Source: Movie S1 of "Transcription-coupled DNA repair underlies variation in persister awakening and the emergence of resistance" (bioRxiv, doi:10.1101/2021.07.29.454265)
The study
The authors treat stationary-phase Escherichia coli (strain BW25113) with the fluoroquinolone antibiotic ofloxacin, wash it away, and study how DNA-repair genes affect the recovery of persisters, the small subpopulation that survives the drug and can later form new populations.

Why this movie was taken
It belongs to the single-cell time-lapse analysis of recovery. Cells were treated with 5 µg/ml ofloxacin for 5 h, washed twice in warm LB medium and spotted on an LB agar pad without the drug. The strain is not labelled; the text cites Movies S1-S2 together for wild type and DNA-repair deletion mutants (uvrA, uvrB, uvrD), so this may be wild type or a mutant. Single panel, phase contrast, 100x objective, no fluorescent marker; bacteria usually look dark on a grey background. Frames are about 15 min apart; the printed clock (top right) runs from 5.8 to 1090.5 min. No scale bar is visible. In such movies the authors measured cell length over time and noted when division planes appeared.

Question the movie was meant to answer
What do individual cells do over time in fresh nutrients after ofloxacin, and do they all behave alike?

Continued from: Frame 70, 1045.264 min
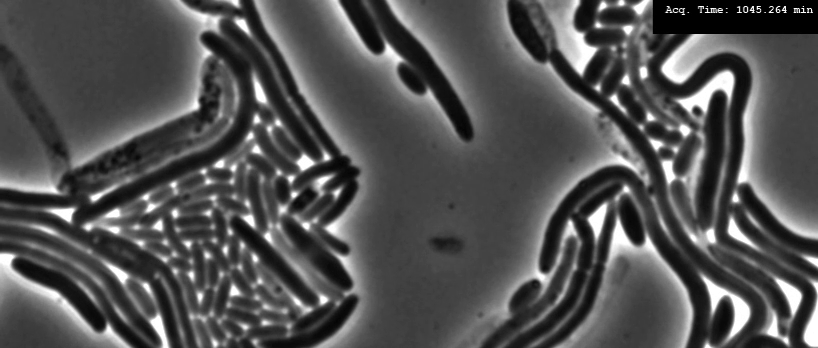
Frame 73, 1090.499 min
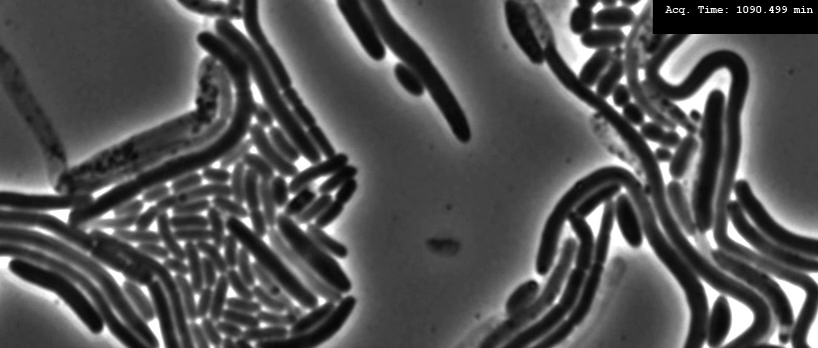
Division is completing its return to one of the late filaments. The slender upper-cluster filament, with one suspected septum in the last note, develops clear narrowings at several points by 1060 to 1090 minutes, with little added length. This pattern supports FtsZ acting at successive gaps between nucleoids as the SOS block lifts, though I cannot see either. The notches beneath the arch persist. In the upper-right lineage, the stout rod notched at 1045 is two short rounded cells by 1060, whereas its older, deeply notched neighbour still has not separated. Septation can therefore finish within minutes or stall for hours among close relatives.

Elsewhere elongation is nearly flat: the right-edge poles and sharply bent filament barely move, suggesting that food or biosynthetic capacity is finally running low. No new lysis is clear, and the mottled cells keep their outlines.

After 18 hours without drug, identical nutrients have yielded dividing lineages, undivided filaments, ghosts and static dark cells. Regrowth was common but did not ensure recovery; sustained division marked the lineages that recovered. Without strain identity or DNA labelling, the role of repair remains inference.

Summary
Starved, ofloxacin-treated E. coli returned to LB rebuild wall and cytoplasm before they can divide. At 6 min nearly all are short rods; by 66 min most are lengthening, and by 126 min the fastest are filamenting, doubling in about an hour. SOS signalling, with SulA blocking FtsZ, probably uncouples growth from division, but neither is visible. Failure begins late: a bundle filament leaks from about 262 min, a small isolated cell that had doubled in length collapses between 277 and 292 min, and vigorous filaments lyse at 292-307, 337-352, 623-638 and 744-759 min. Two slow starters recover first. A cell in the small cluster notches at 382 min and becomes five short rods by 457 min; the small isolated rod that came to lie against it splits at 518-548 min, and their progeny pack together. Filaments in the upper cluster and upper-right bundle regain division around 563-623 min, cutting stored length into rods with little added mass. Others divide or notch only around 1000 min or later. At 1090 min, dividing lineages coexist with undivided filaments, ghosts, granular cells and nearly static dark cells.

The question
The cells do not behave alike. Most elongate without dividing, then follow different paths: repeated division (from 382 min, slower after about 820 but continuing to 1090), lysis or leakage (262-382, 623-638, 744-804 min), continued filamentation, or near-stasis through 1090 min. Touching cells diverge, so internal state, more than access to food, probably decides. Elongation alone does not mark a persister; sustained division is the better sign of recovery. In wild-type E. coli after the same ofloxacin dose, persisters likewise filament, induce SOS and then septate at several sites, and growth before division did not consistently separate them from cells that died [PMC6414640]. The movie answers the descriptive question clearly for these cells, but only partly overall: a few dozen cells, some leaving the field, cannot give persister frequency. With strain unknown and DNA unlabelled, it cannot show what repair genes do.

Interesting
1. The first two cells to found dividing lineages were slow starters: each lengthened only about 1.4-fold in the first two hours, against nearly fourfold for the trio's filament, while many fast elongators lysed or stayed blocked. Delayed growth may allow repair before replication meets damaged DNA; elsewhere, holding growth back after fluoroquinolone raises survival through repair that depends on recA or uvrD [PMC13592689]. Slowness is not enough, since other slow cells stalled or lysed, and two founders keep confidence low. Track many cells with SOS and nucleoid reporters, relating growth lag to fate.

2. Recovering filaments divide in bursts and release tiny round products that barely grow (from about 593 min). FtsZ may use several gaps between nucleoids, sometimes enclosing little or no DNA. In other work sulA promoter activity fell in cells that went on to divide and stayed on in elongating cells that did not [PMC8764555], which fits a lifted block. I am confident of the bursts, less of the missing DNA. Image labelled FtsZ and a nucleoid marker such as HU-mCherry.

3. Cells fail in two ways: sudden whole-length loss of density within 15 min, or slow paling over an hour or more, often with dark granules (262-382, 744-1090 min). The first could reflect wall failure or prophage lysis genes, the second gradual leakage with protein aggregation. The distinction is fairly clear, though one bundle filament fading over 30-45 min (759-804) falls between; its causes are speculative. Compare prophage-deleted strains, using propidium iodide and labelled IbpA.

